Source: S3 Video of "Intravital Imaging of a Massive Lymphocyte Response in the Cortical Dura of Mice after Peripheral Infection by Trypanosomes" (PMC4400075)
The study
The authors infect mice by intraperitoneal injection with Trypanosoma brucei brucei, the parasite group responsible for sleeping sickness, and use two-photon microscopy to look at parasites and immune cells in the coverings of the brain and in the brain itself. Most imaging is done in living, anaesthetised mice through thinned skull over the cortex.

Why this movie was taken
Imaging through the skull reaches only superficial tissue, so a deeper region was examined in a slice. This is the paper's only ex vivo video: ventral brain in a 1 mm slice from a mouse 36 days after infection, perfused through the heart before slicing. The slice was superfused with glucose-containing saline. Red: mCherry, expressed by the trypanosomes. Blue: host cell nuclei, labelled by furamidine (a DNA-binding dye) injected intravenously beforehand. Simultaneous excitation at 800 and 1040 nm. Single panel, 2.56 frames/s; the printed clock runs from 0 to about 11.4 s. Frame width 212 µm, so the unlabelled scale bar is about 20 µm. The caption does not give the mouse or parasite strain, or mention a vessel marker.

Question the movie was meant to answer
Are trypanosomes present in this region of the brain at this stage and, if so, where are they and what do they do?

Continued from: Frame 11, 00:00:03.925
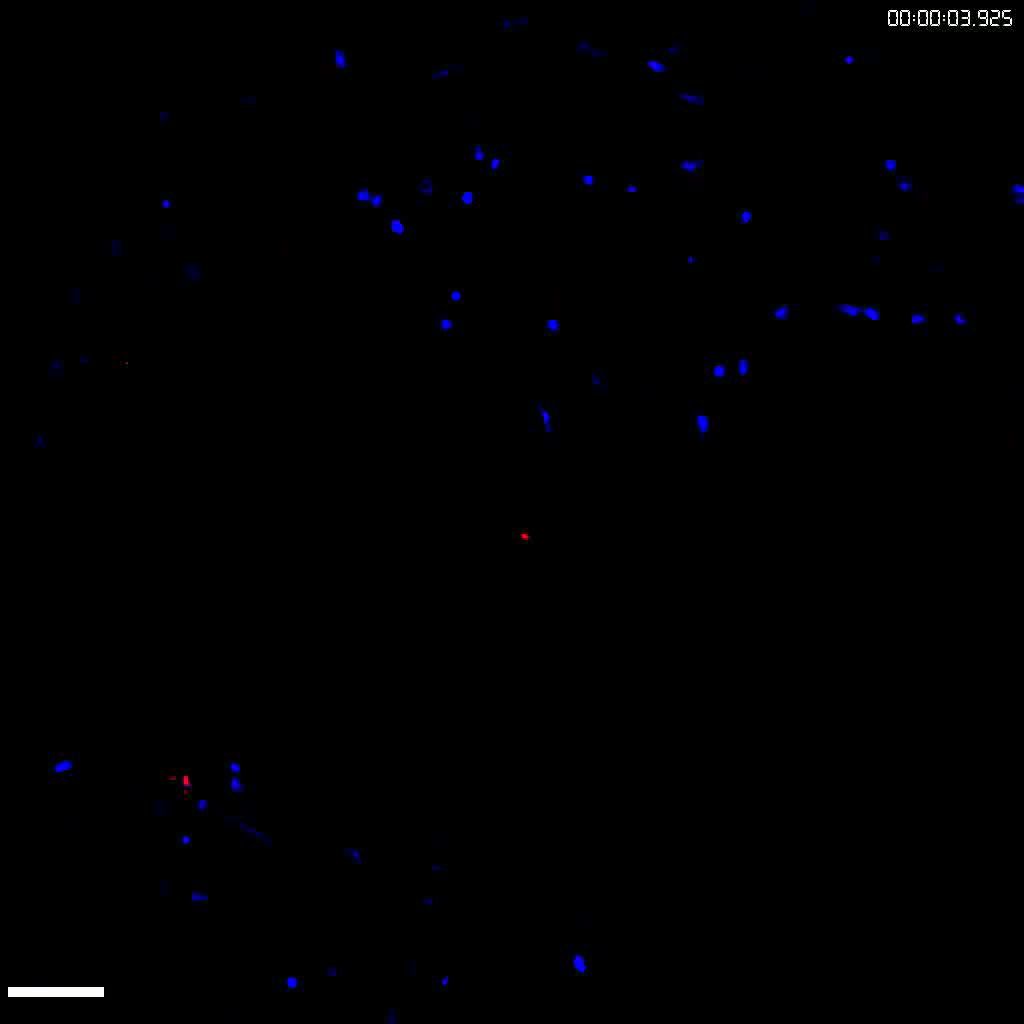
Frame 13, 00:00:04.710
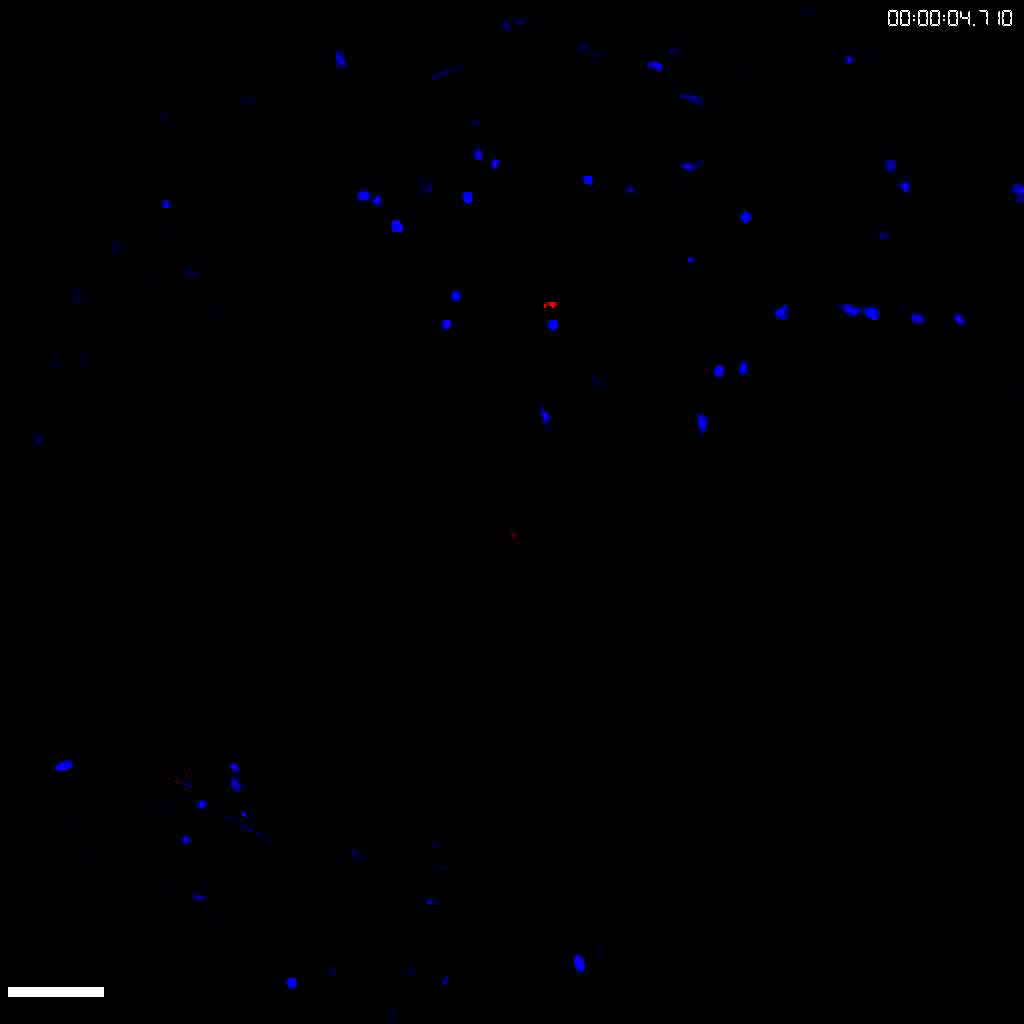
The parasite beside the nucleus comes back into the optical section next to the same nucleus, first as a faint mCherry spot and then, 0.39 s later, as a brighter, arched body about 3 µm long. Its return meets the test I set: it was probably flexing out of view while held near this site, not swimming away, although a second parasite arriving there cannot be excluded. The adjacent nucleus stays sharp throughout, so the cell's own bending explains this better than focus.

The parasite in the zone without labelled nuclei does the opposite. It puts out a faint, thin projection, then its bright body disappears, leaving a dim spot about 2 µm away on the side where the projection lay. The spot continues the cell's return course and lies within 2 µm of where it was at 0 s, so the cell has traced a curved excursion nearly back to its start. The thick part has probably tilted out of plane, leaving only a slender part visible, perhaps the leading tip.

The third parasite fades to a trace at its usual place. The opposite brightness changes of these parasites argue against a general loss of signal.

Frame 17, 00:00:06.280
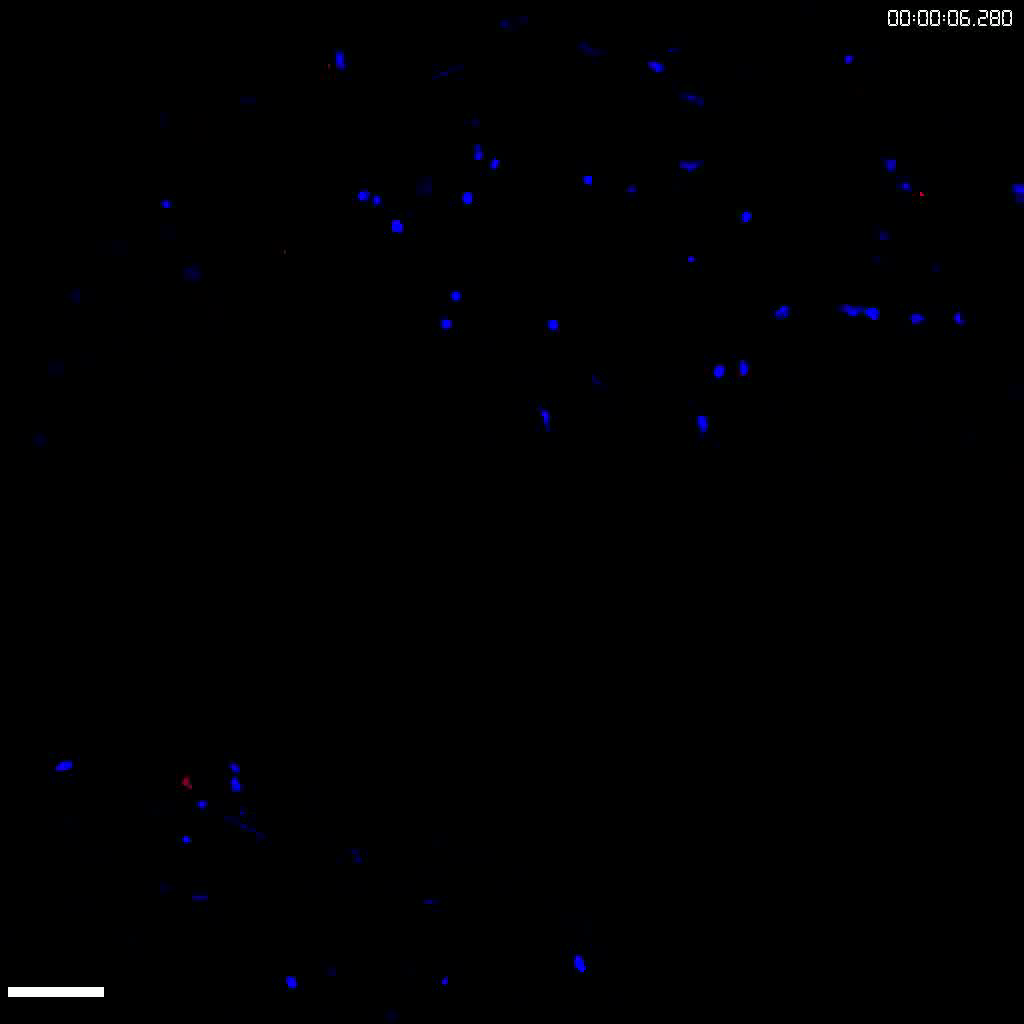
The parasite in the zone without labelled nuclei has left the optical section: its last dim spot is gone by 5.10 s and nothing reappears inside the zone for over a second, although it was visible in every earlier frame. Host nuclei elsewhere remain visible, so the parasite probably moved up or down. After its slow, curved travel in this plane, movement in depth is plausible, although a prolonged bend out of plane is still possible.

The parasite beside the nucleus flexes repeatedly through the plane. It shrinks to a thin streak, returns as a bright, extended body at 5.50 s, fades and then vanishes, always at one site while the adjacent nucleus stays unchanged. Repeated return favours tethering or confinement, but the frame rate cannot give its beat frequency.

The third parasite strengthens and changes from a short rod to separated specks to a compact body, making its motility more convincing. At the margin of the nucleus-free zone a small spot flashes at 5.50 s, less than 2 µm from the one seen at 1.96 and 2.36 s, so that place probably holds a real source rather than noise. The isolated mCherry spots remain unidentified.

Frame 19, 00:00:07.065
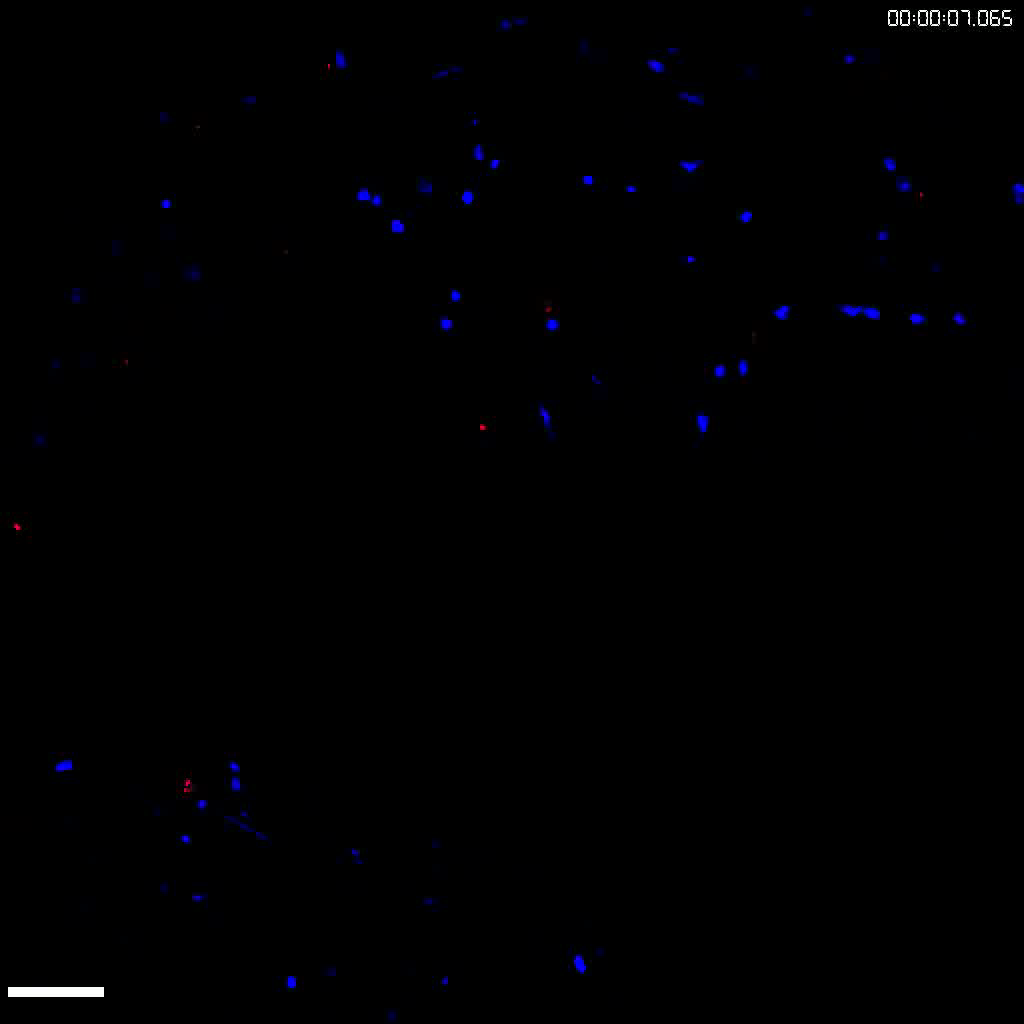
A compact mCherry body under 2 µm long enters the optical section at the margin of the zone without labelled nuclei, brightens, and shifts about 1.7 µm in 0.39 s while nearby nuclei hold position. Weak spots lay within about 2.5 µm of this place at 1.96, 2.36 and 5.50 s, the first two while the zone's own parasite was in view some 27 µm away. This is therefore more likely another cell, mostly out of plane, than that parasite returning. One short step cannot separate swimming from bending.

The parasite beside the nucleus probably returns, first as a trace and then as a dim, rounded spot just over 1 µm across, about 1 µm nearer the nucleus than before. That would fit flexing through the plane at a restricted site, but too little of it shows to be sure it is the same cell. The third parasite brightens, then breaks into specks without leaving its place, as a thin, curving cell would.

Another body appears at the field's edge and brightens without moving. Several faint host nuclei also brighten slightly, so a small focus change may contribute to these appearances.

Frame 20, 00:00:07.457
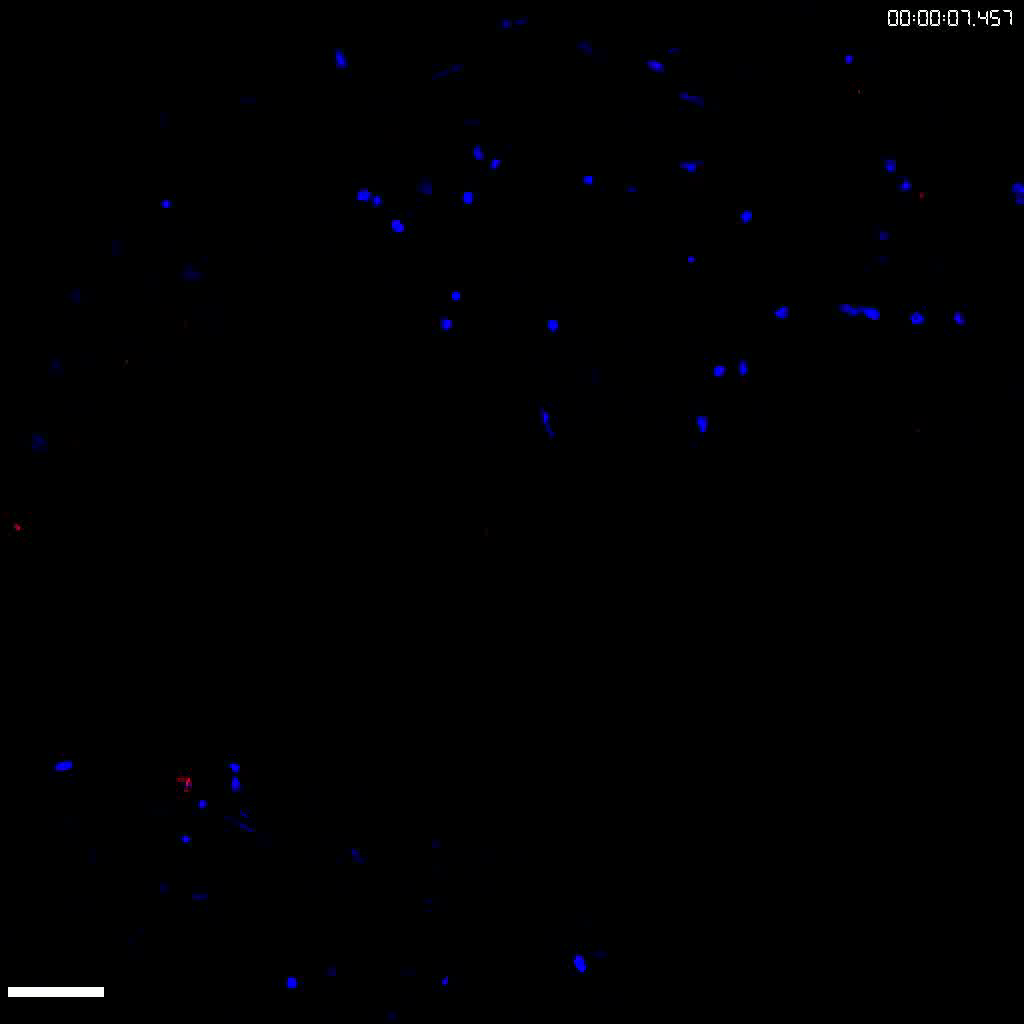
Two bodies that had just come into view leave the optical section together: the compact body at the margin of the nucleus-free zone vanishes within 0.39 s, and so does the dim one beside the nucleus. That adjacent nucleus stays bright, and the elongated, probably endothelial, nucleus near the first looks slightly sharper, so signal loss in this area is unlikely. A few faint nuclei dim, however, so a small focus change may contribute. The compact body was visible too briefly this time to tell whether it was swimming through the plane or bending. A barely visible speck about 20 µm away is too close to noise to count as its track. For the parasite beside the nucleus, another disappearance fits its earlier flexing in and out of view.

The third parasite stays in view and keeps reshaping. Its signal spreads into a forked outline reaching about 1.5 µm further to one side, while the closest nuclei hold position. It is too dim for the fork itself to be trusted, but the added reach favours active bending at one site. The body at the field's edge dims without moving.

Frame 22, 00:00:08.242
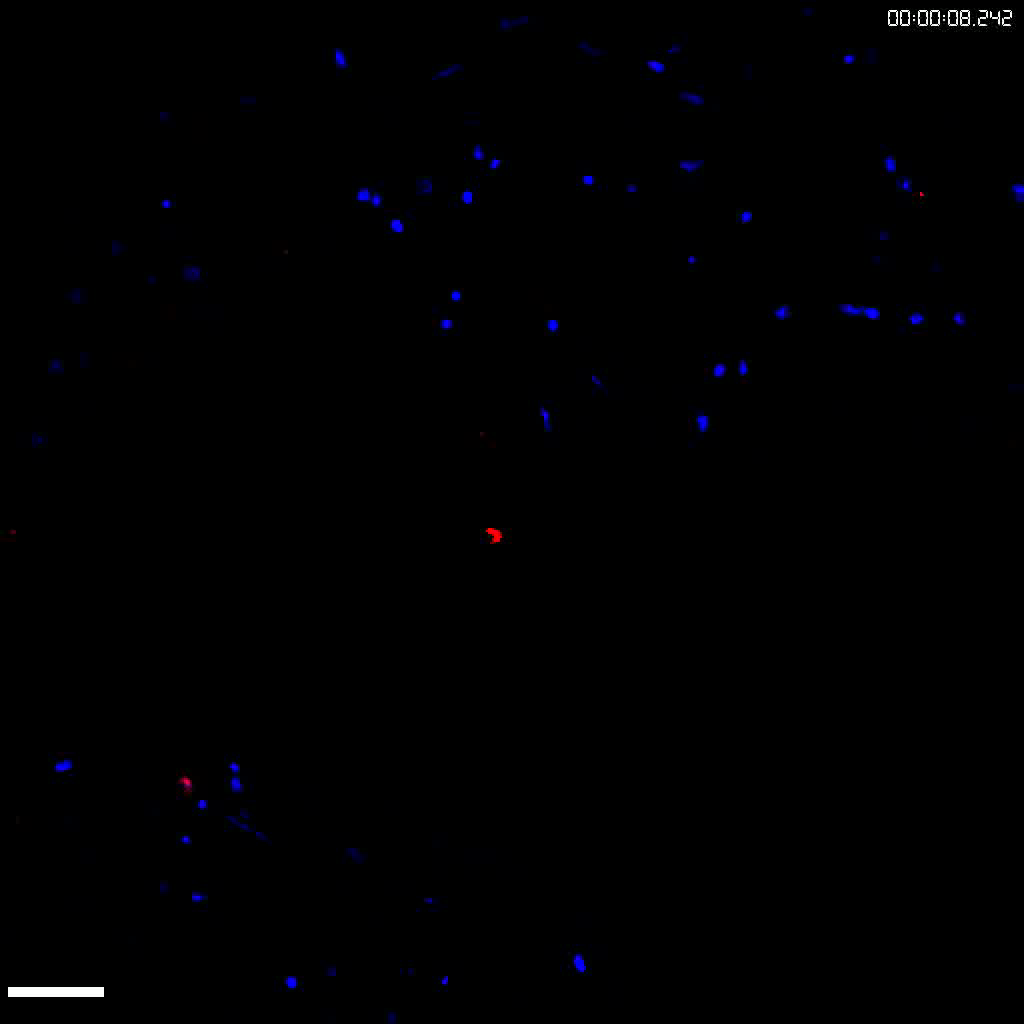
A trypanosome has entered the optical section inside the zone without labelled nuclei and is bending there. Within 0.39 s it appears as a bright, oblique rod about 2.5 µm long, then opens into a hook of roughly 3 µm while its centre moves less than 1 µm. That is flexing at one site, with little sign of travel. A thin host nucleus nearby sharpens slightly, but so small a focus change does not explain the refolding.

This body arises where I dismissed a barely visible speck as noise; the speck was probably its first part to enter the plane. It could be the compact body last seen at the zone's margin or the zone's original parasite, but no track links them. A faint mCherry trace about 20 µm away at that margin allows for two separate cells.

The third parasite keeps its forked outline, then draws in to a compact body at its usual place, again favouring local bending. The body at the field's edge disappears and returns dimmer, so its motility remains uncertain.

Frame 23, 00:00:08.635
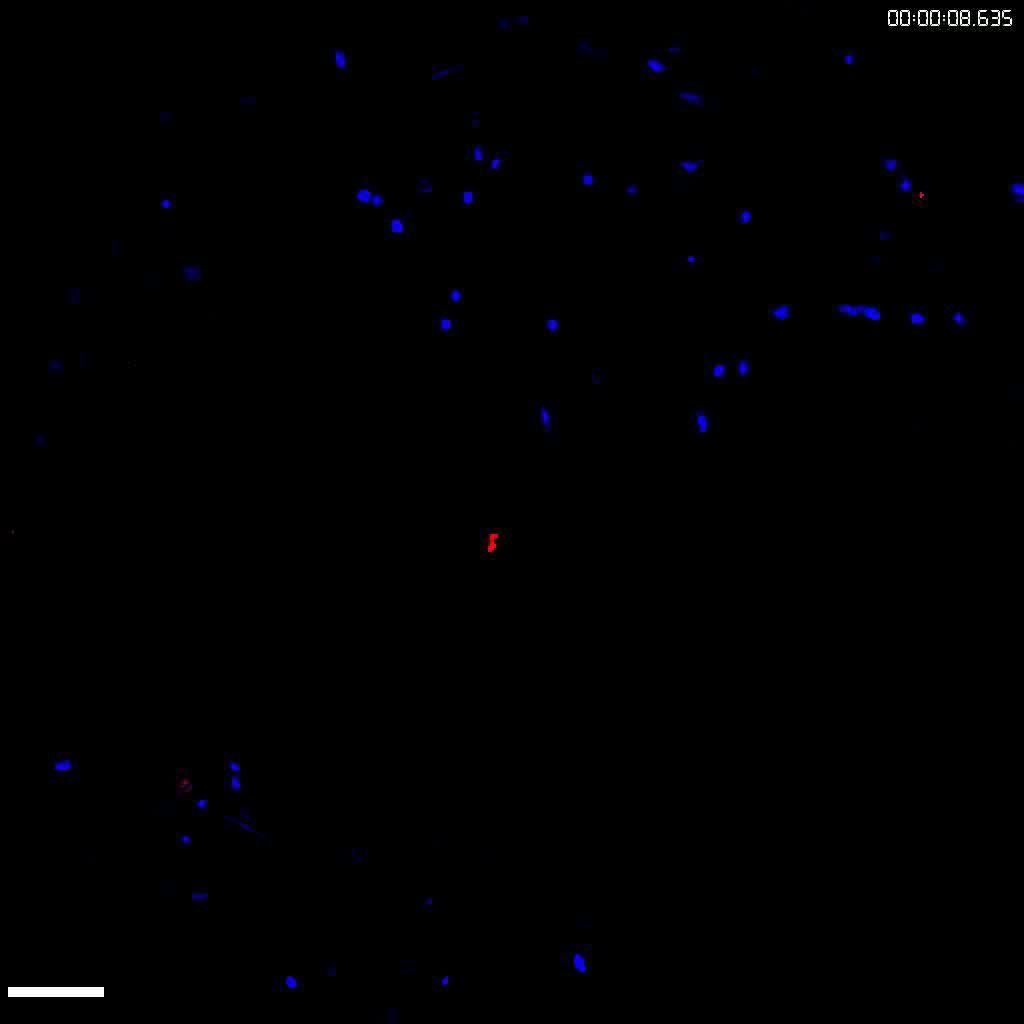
The trypanosome in the zone without labelled nuclei keeps bending and shows little travel. In 0.39 s its hook straightens into a slimmer, slightly kinked body about 4 µm long, turned to a steeper axis, while its centre shifts only about 1.5 µm. The host nuclei hold position, so this is not slice movement. Flagellar beating explains the unfolding, which also brings more of the cell's length into the plane. The shift is no larger than reshaping could cause, so slow swimming remains unproven in this stretch.

The faint trace at that zone's margin disappears. A thin host nucleus some distance away fades too, so a small focus change could be responsible. Its loss does not undo the case for two cells, since the trace and this trypanosome were in view together and weak spots have recurred at that place.

The third parasite loses its compact body and returns to a dim ring of specks at its usual place. Nearby nuclei stay visible, so it has probably flexed mostly out of the plane again. The body at the field's edge almost vanishes without moving, leaving its motility uncertain.

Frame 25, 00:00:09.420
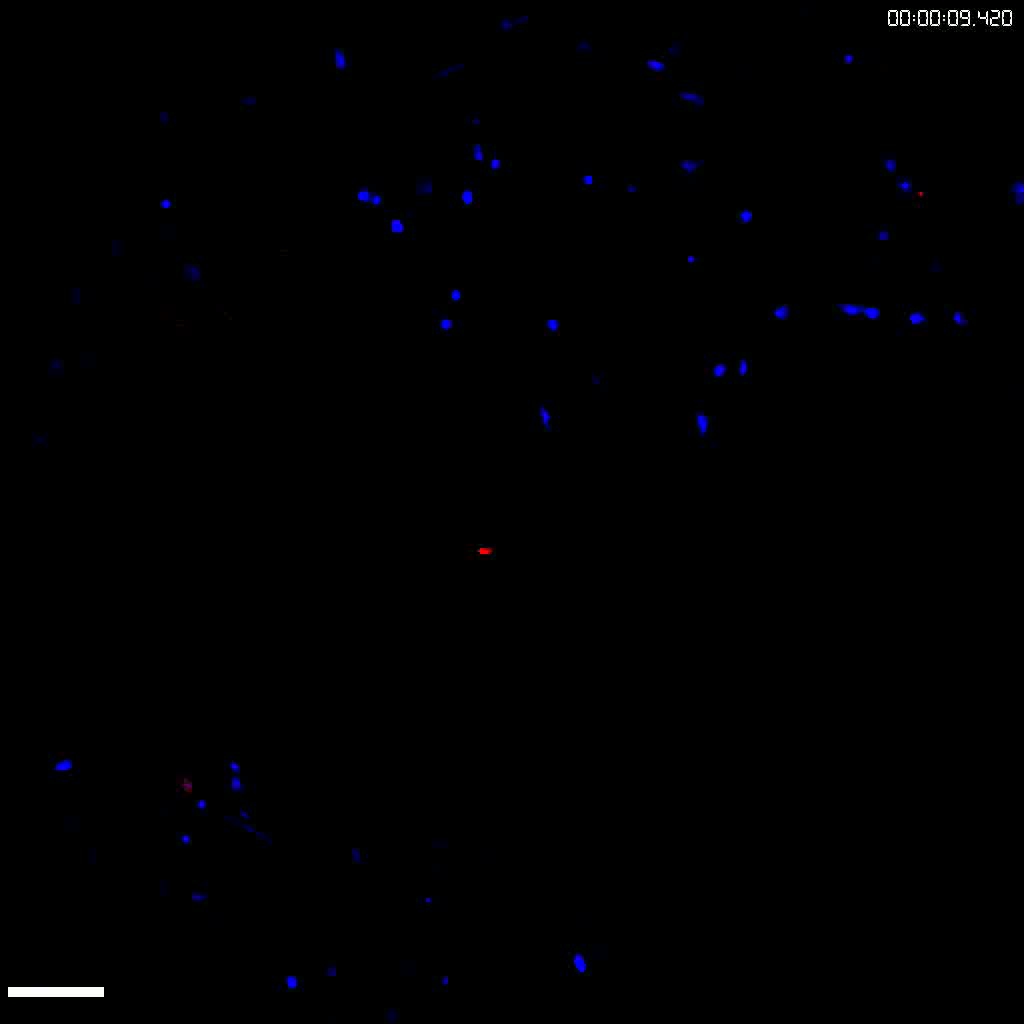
The trypanosome in the zone without labelled nuclei refolds again, and its visible part turns through nearly a right angle. Its kinked body of about 4 µm becomes a shorter, wedge-like one lying across its former axis within 0.39 s, then a thin streak under 3 µm long. Bending has probably carried much of the cell out of the optical section. Its centre shifts just over 1 µm and then about 2 µm, giving a net displacement of roughly 2.5 µm while nearby host nuclei hold position. That allows slow progress, but the two steps differ in direction, so reorientation with little travel remains the better reading.

The third parasite gathers from its ring of specks into a brighter short rod, then fades to a dim cluster at its usual place, consistent with continued flexing. A small mCherry spot beside a pair of nuclei vanishes and returns unmoved. The body at the field's edge brightens, then disappears; because some faint nuclei also sharpen and fade, its motility stays uncertain.

